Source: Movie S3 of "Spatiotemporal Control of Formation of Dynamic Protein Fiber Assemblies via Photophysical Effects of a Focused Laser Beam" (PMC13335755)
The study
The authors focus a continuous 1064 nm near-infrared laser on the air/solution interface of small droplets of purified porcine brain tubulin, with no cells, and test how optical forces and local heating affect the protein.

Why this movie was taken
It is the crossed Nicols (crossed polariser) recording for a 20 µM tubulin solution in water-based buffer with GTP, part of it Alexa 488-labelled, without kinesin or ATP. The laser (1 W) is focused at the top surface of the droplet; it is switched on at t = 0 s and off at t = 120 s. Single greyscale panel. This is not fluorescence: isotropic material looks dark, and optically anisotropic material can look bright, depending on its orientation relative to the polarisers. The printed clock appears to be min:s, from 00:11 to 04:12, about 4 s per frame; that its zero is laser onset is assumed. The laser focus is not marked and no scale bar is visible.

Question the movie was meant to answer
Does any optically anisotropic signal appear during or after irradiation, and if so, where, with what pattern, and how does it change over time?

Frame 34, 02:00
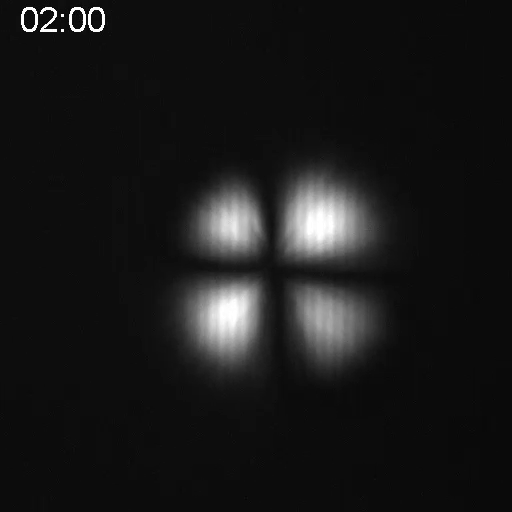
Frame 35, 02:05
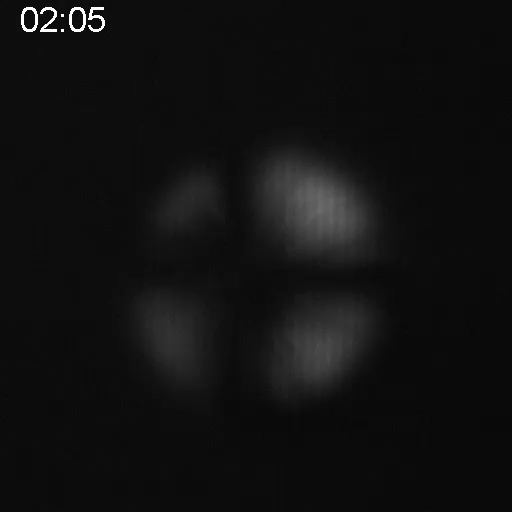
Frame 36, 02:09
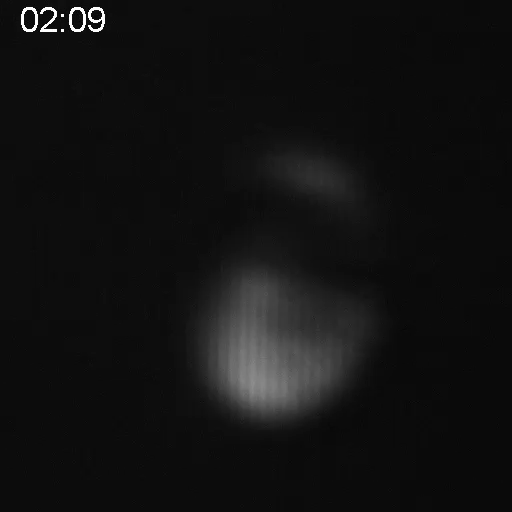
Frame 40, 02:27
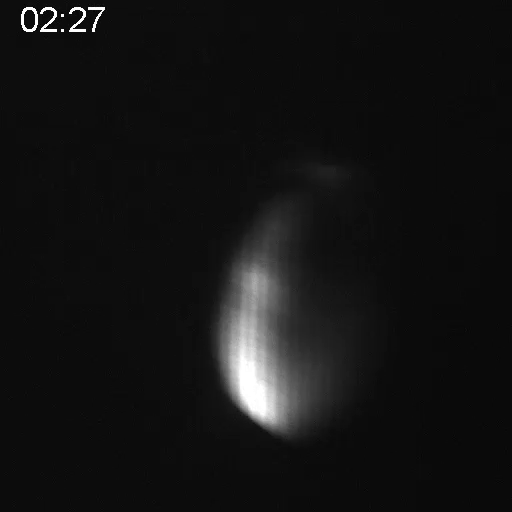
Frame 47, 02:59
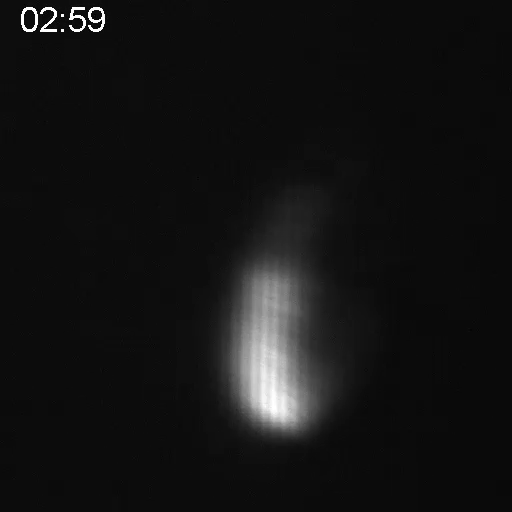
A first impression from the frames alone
One end of the released tubulin body stays at the former cross centre, as if hinged there. Seen: from 02:09 on, the bright body has an abrupt step in signal at one end. By eye, the step lies very close to where the dark arms crossed at 02:00. It stays near that level through the crescent stage (02:27-02:46), the thickening (02:55) and the slow lean to 04:12, shifting only slightly sideways. Beyond it there is only a thin arc or faint tail. The opposite tip also holds its place after about 02:27, so the body changes width and lean more than length. Notes 8-13 describe tilting and leaning but not this fixed point. Inference: the core made at the presumed focus may be denser, cross-linked, heat-fused or stuck to the interface, so that the freed sheet folds about it. Alternatively the step marks a crease, or the place where the local axis becomes parallel to a polariser. A fixed camera or illumination step is less likely, because before release the lobes on both sides of this level could be equally bright.

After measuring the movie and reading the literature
Freed tubulin body is not hinged at centre
In one recording, after the laser is switched off, a bright-to-dim boundary inside the freed tubulin body stays near the height of the old cross centre, but it slides sideways while the body swings about its far tip, so it does not act as a hinge.

Tubulin gathered at the laser focus grows as a rosette of radial fibres, which between crossed polarisers gives four bright lobes and a dark cross. When the laser stops, it comes free and turns into a crescent. The first reader saw one end of the freed body stay at the old cross centre and proposed a hinge. Only one polarised recording at 20 uM exists, so everything here concerns one body; its cause cannot be tested without protein or 3D images of the same droplet.

The level is real. The cross was centred near x=272, y=270. The bright body's sharp upper step lies at rows 272-274 just after release and 270-272 in all 18 late frames; the tracker recovers known shifts, and no fixed edge exists in the background.

The hinge is not supported. The step climbs about 20 pixels in the crescent stage and slides about 40 pixels (roughly 12 micrometres) sideways. Between 02:55 and 04:12 the body shifts 27.6 pixels beside the step but 0.7 near the lower tip, turning about row 454, near the opposite end. The step is also not an end: a dim limb continues above it. In the one unpolarised replicate, the old-centre region is not the still point either.

Why one half is dim is open. A tilted bowl of radial fibres would dim where fibres are steep or near a polariser axis (optics), and the replicate shows even protein across the old centre once its crescent has settled. But my model speaks partly against the simplest version: strong one-sided dimming appears in 12 of 96 general poses, in 20 of 420 side-on poses, and in 0 of 180 side-on poses with small lean, while the bright body leans only about 6 degrees late on. Uneven fibre order, shape or focus must contribute, or the dim half really has less material; its steady fading fits that. I give orientation 45%, real asymmetry 30%, a fold 12%, a hinge 5%.

The paper describes an umbrella-like release and shows the half-bright crescent in Fig. 1c at 150 s without discussing the boundary; other figures and supplements viewed add nothing on it. Six searches found no hinge at a former focus. The level is a correct note, the mechanical reading is wrong for this body, and interest is low.

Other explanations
1. Real asymmetry in amount: the dim half is thinner, torn or dissolving (about 30%). For: steady fading from 0.22 to 0.05; the even-bowl model struggles with the pose. Against: S2 crescent is even and the paper reports no significant dissociation, but neither is this droplet.
2. A crease, fold or other fixed material line that does not pin the body (about 12%). For: row 270-272 in 18 of 18 late frames. Against: no kink at that level in the one replicate.
3. Dense, heat-fused or stuck core acting as a hinge (about 5%). For: near-constant row; a small disc lies at the focus at 02:00 in S1/S15. Against: 27 px sideways slide with the opposite tip still in x, ~20 px excursion, and no attached core seen after release in S1/S15.
4. Fixed scan, illumination or display edge (about 3%). For: the very constant late row. Against: no background edge, comparable lobes before release, excursion to row 252.
The remaining 5% is unassigned. The late swing could be attachment near the lower tip, or slow free drift plus rotation; these were not separated.

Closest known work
PMC13335755 (opened, source; nearest): same event, umbrella-like release and half-bright crescent shown. Left as new: only the measured height, sideways slide and swing of the boundary in one body.
PMC6173061 (opened in passages): fibres steep to the image plane lose retardance as cos^2 of inclination. Same optical principle; brain sections, no released moving body.
Not opened, abstract openings only: PMC4772699 (heat-made lysozyme spherulites with amorphous core and radial needles; no laser, no release), PMC12569677 (optical trapping towards amyloid; no radial bowl), PMC11501571 (static Maltese-cross ascorbic acid spherulites).
Six searches returned no report of a hinge at a former focus.

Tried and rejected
Rejected: fixed camera row (background, lobe balance, step excursion). Rejected: per-column edge tilt as a rotation measure, unstable in frames 40-44 and 60-63. Rejected: rigid pivot fits for frames 36-43, because shape and focus change. Rejected: S4 and S6 as replicates; S15 is unfiltered S1, not an independent droplet. Weakened by my own test: an even, symmetric radial bowl as the whole explanation (0 of 180 small-lean poses reach the observed late imbalance); the model's local-drop measure is uninformative, since 361 of 420 poses pass it.

